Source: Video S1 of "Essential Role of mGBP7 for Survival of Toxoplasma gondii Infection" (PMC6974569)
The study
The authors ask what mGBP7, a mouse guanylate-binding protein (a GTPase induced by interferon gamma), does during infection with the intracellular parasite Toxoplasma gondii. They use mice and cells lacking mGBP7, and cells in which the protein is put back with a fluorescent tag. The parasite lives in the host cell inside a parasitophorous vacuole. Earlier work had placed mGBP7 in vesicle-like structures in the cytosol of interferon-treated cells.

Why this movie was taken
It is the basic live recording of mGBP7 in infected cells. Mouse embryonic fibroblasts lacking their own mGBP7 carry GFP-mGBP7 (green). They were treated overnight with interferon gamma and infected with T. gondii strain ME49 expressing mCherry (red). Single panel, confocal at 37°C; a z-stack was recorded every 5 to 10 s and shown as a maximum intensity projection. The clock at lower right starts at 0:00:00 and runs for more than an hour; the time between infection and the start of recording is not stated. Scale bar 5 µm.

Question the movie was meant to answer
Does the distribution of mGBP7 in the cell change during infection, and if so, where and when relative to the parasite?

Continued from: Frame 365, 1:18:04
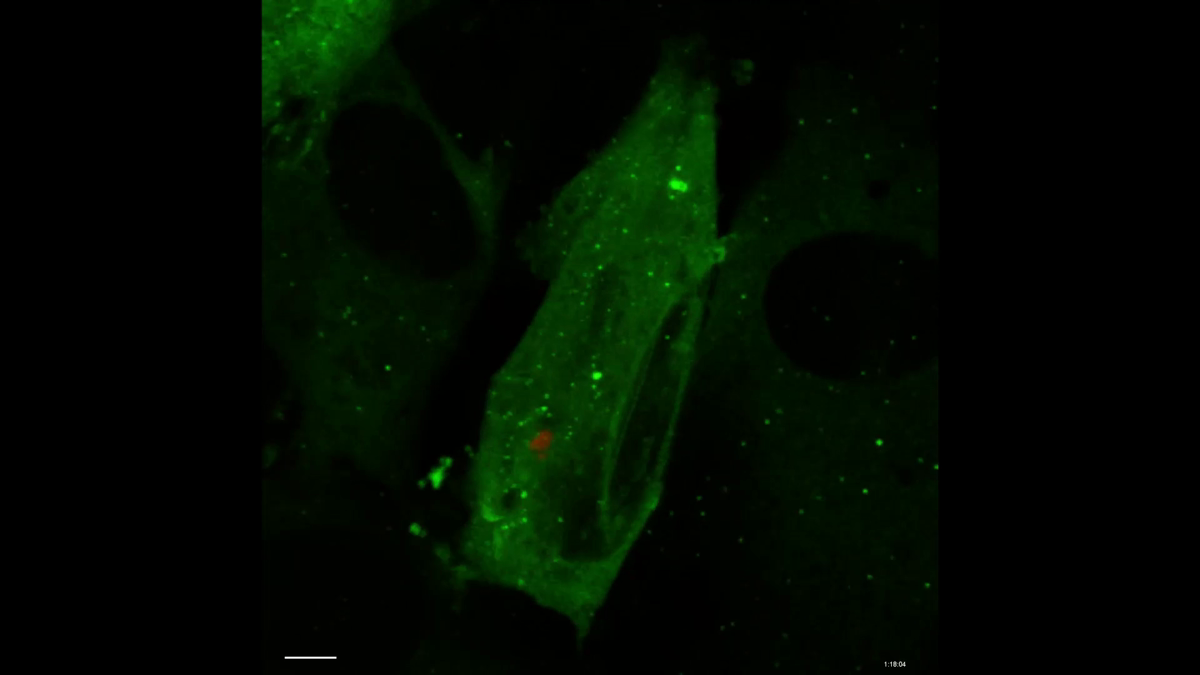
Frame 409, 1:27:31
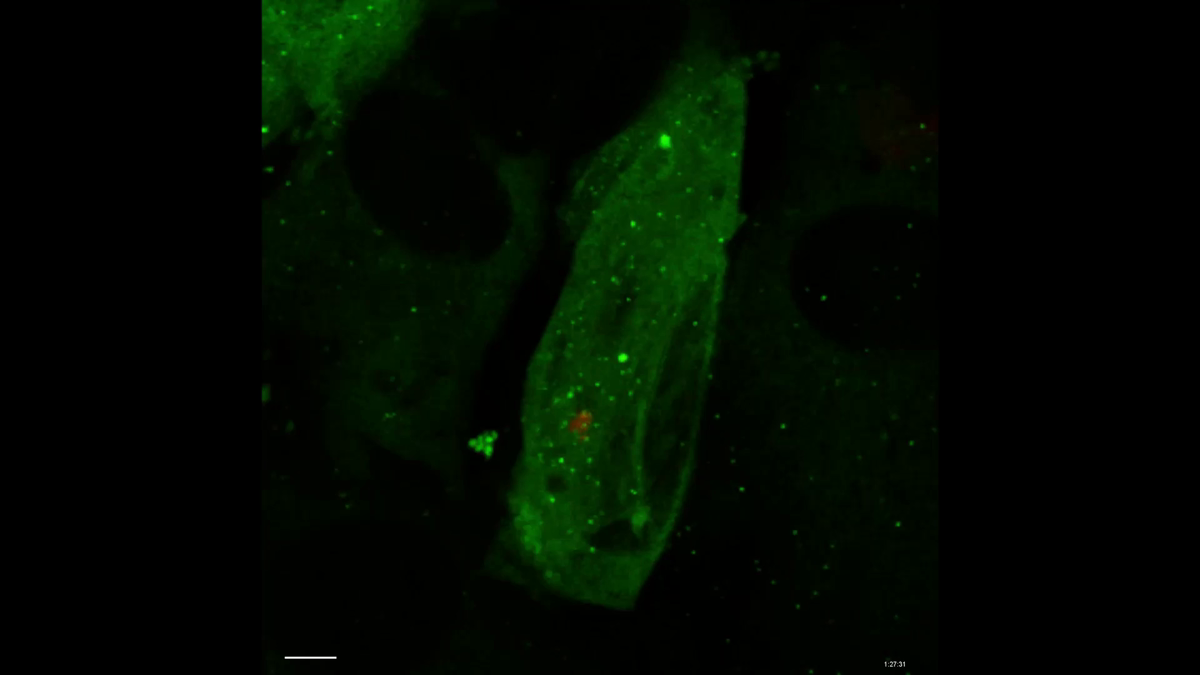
MGBP7 is probably making its first lasting contact with the parasite: from 1:26:52 small puncta sit over *Toxoplasma* at one tip and mid-body, and by 1:27:31 another lies at its side lobe. Fainter overlaps around 1:22:47 and 1:26:00 do not build up, and there is still no continuous rim. In a projection these puncta could lie above or below the vacuole, and the whole field slips about 2 µm just then, so only persistence or growth would establish docking. The curved streak near the parasite is gone by 1:19:34, which fits a passing surface fold rather than recruitment. Most of the parasite's roughly 4 µm shift is shared with the large punctum and the neighbours.

The flap's bilobed punctum rounds up by 1:21, thins to a comet-like smear at 1:23, is missing at 1:24:43 and is back as one compact body by 1:26:26. It may have left the imaged depth, so this decides neither for merging nor for division. The pole forms a rounded fold at 1:21, then bright curled ruffles at 1:26 that quickly subside, leaving a blunt edge where it had tapered. The nearby vacuole remains uncoated. The shed fragments beside the cell have become a persistent grape-like cluster. A faint, diffuse mCherry patch crosses above the neighbour by about 5 µm in under half a minute, too fast for a cell's own contents and more like an out-of-focus parasite or debris drifting in the medium.

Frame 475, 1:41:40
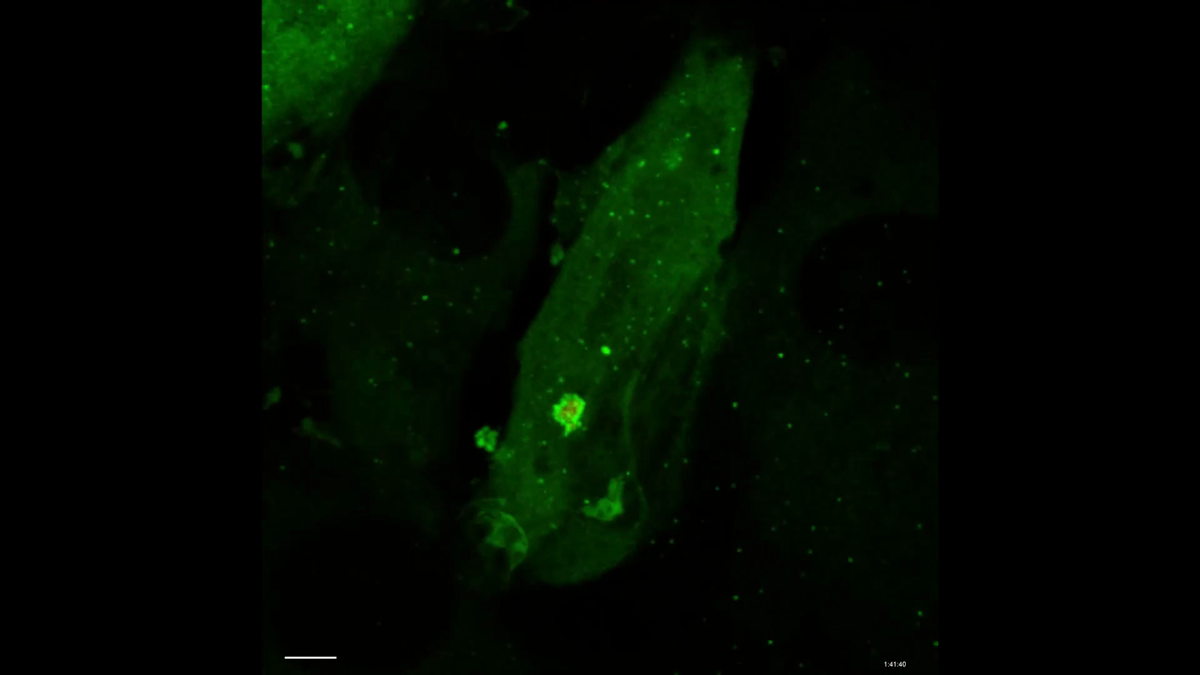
MGBP7 has now recognised the parasite, moving from scattered puncta to a dense coat around *Toxoplasma* in about 14 minutes after some 87 minutes of apparent indifference. Puncta at one tip, over the mid-body and on the opposite flank hold their places and brighten at 1:29:52, supporting the earlier overlaps as real docking. A broken granular ring grows between them by 1:32:14, surrounds most of the parasite by 1:34:35, then thickens, with the lower tip covered last.

Several separate starting points that fill in, rather than one front sweeping around, suggest self-reinforcing assembly, probably on the vacuole membrane once upstream factors marked it; those factors are not visible here. Vesicles and cytosolic protein could both supply it. Small puncta in the host's central cytoplasm thin by about a quarter from roughly 1:36:30, with no matching fall in the neighbour, while the diffuse signal dims no faster than the neighbours', so a contribution from puncta is plausible. The large central punctum persists. GFP now overlaps the mCherry body too, though a projection cannot distinguish entry from coat above or below it.

The nearby vacuole stays uncoated despite vigorous cup-like ruffling, so recruitment is selective. The flap's large punctum vanishes, returns and ends as a diffuse patch, perhaps moving through the edge of the imaged depth.

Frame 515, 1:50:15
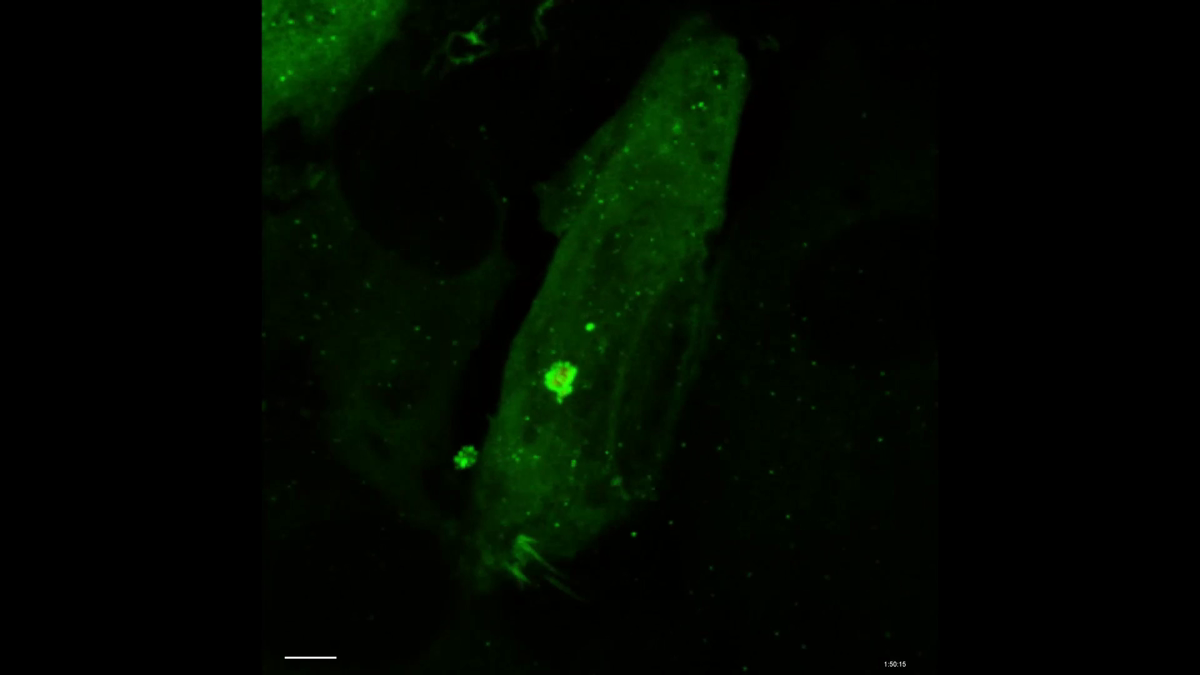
MGBP7 is consolidating its hold on the parasite, turning a granular ring into a thick, nearly continuous shell. The coat gains signal from 1:41:40 to about 1:45, then changes little, so the fastest loading is over. It stays lumpy, keeps its lower tail and hardly widens, at about 3.4 µm across: the added GFP lies mostly over the mCherry body, which looks mottled. This could be mGBP7 entering the vacuole through a damaged membrane, or simply more coat above and below in the projection. With the related mGBP2, both outcomes have been recorded live: protein that stayed at the vacuole membrane for hours, and protein that passed through to the parasite's own membrane (PMC4786432). The mCherry neither spills visibly into the cytosol nor drops faster than its earlier gradual dimming, so gross parasite lysis is not evident.

The large central punctum persists, and small puncta remain at about three-quarters of their density before coating, so loading may draw on the vesicle-like pool but does not exhaust it. The flap's punctum returns as a compact body at about 1:44:30, looks double near 1:47 and is faint again by the end. The vacuole near the parasite is still uncoated, and its roughly 3 µm shift matches that of the parasite and punctum, indicating shared drift.

The pole's cup-like folds collapse, then spikes appear as its lamella draws back, perhaps retraction fibres. The grape-like cluster separates from the cell edge, supporting its identity as shed fragments.

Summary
Interferon gamma leaves these fibroblasts with a standing mGBP7 pool, part diffuse in the cytosol and part in mobile puncta. For more than 80 minutes that pool ignored the *Toxoplasma* in the central cell: no rim formed and no puncta stayed docked, although the host ruffled vigorously and probably took up fluid by macropinocytosis. A faint overlap at about 1:22:47 did not last. Lasting puncta appeared over the parasite from about 1:26:52 at several separate points, formed a granular ring by 1:32:14, surrounded most of the parasite by 1:34:35 and thickened to a dense coat by 1:41:40. Loading went from a tenth to nine-tenths of its final level in about 14 minutes and slowed after about 1:44, leaving a lumpy shell with GFP also over the mCherry body at 1:50:15. A slow or rare trigger followed by fast filling-in suggests self-reinforcing assembly, as expected of a GTPase that assembles on membranes. In other work, Atg3 and Atg5 are needed for IRG and guanylate-binding proteins to dock on such vacuoles (PMC3895038); none of these was visible here. The host's diffuse signal dims no faster than its neighbours', as bleaching would give, but its small puncta thin by about a quarter after roughly 1:36:30 while the neighbour's do not. A fall in cytosolic protein and vesicles was reported for mGBP2 (PMC4786432); here it is only suggestive.

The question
Yes: mGBP7 moves from dispersed puncta and cytosol to a concentrated coat around the parasite. The movie answers "whether" and "where around the parasite" clearly for this one cell: 0:00:00 to 1:18:04 show no coat, 1:26:52 to 1:41:40 show docking and assembly, and 1:50:15 shows the shell. "When" is partly answered, because the time since infection is unknown, and the field slips by about 2 µm just as the first puncta settle. The exact compartment is also only partly answered. The coat is probably on the vacuole membrane, but no membrane marker is present. GFP over the mCherry could mean entry into the vacuole or parasite, or coat above and below it in the projection. The parasite's fate is not shown.

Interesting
1. The coat starts at several separate points and fills in within minutes. This could mean scattered lesions or marks seed cooperative assembly. The sequence is clear, the mechanism a guess. Another recording of this study, with mGBP3, shows a more even rim that brightens over tens of minutes, so the pattern may vary. Its mGBP2 recording shows a vacuole ringed by mGBP2 while mGBP7 is present at only a few points, so mGBP2 is one candidate for an earlier mark. Test: image many vacuoles with tagged mGBP2, IRGs or galectins, and compare GTPase-dead mGBP7.

2. Probable macropinosomes, including one lasting over an hour a few micrometres from the parasite, never gain a strong coat, even though a bright mGBP7 punctum sat at that one's rim for about a quarter of an hour. Contact alone may therefore not be enough, and mGBP7 may distinguish the parasite's vacuole from other large vacuoles. I am fairly sure they stay uncoated, less sure of their identity; the clearest cup-to-vacuole sequences are in the neighbour at about 19 to 20 minutes and in the host's flap at about 58 to 60. Test: load fluorescent dextran and compare intact with deliberately damaged macropinosomes.

3. Large puncta behave differently from the vacuole's supply. The central one persists through coating, while the flap's grows from about 25 minutes, becomes bilobed, then after 1:23 repeatedly fades and returns, perhaps by leaving the imaged depth. They could be storage assemblies or unrelated compartments; I am unsure. Test: photoconvert puncta or cytosolic mGBP7 separately and see which reaches the coat, with endolysosomal markers for identity.

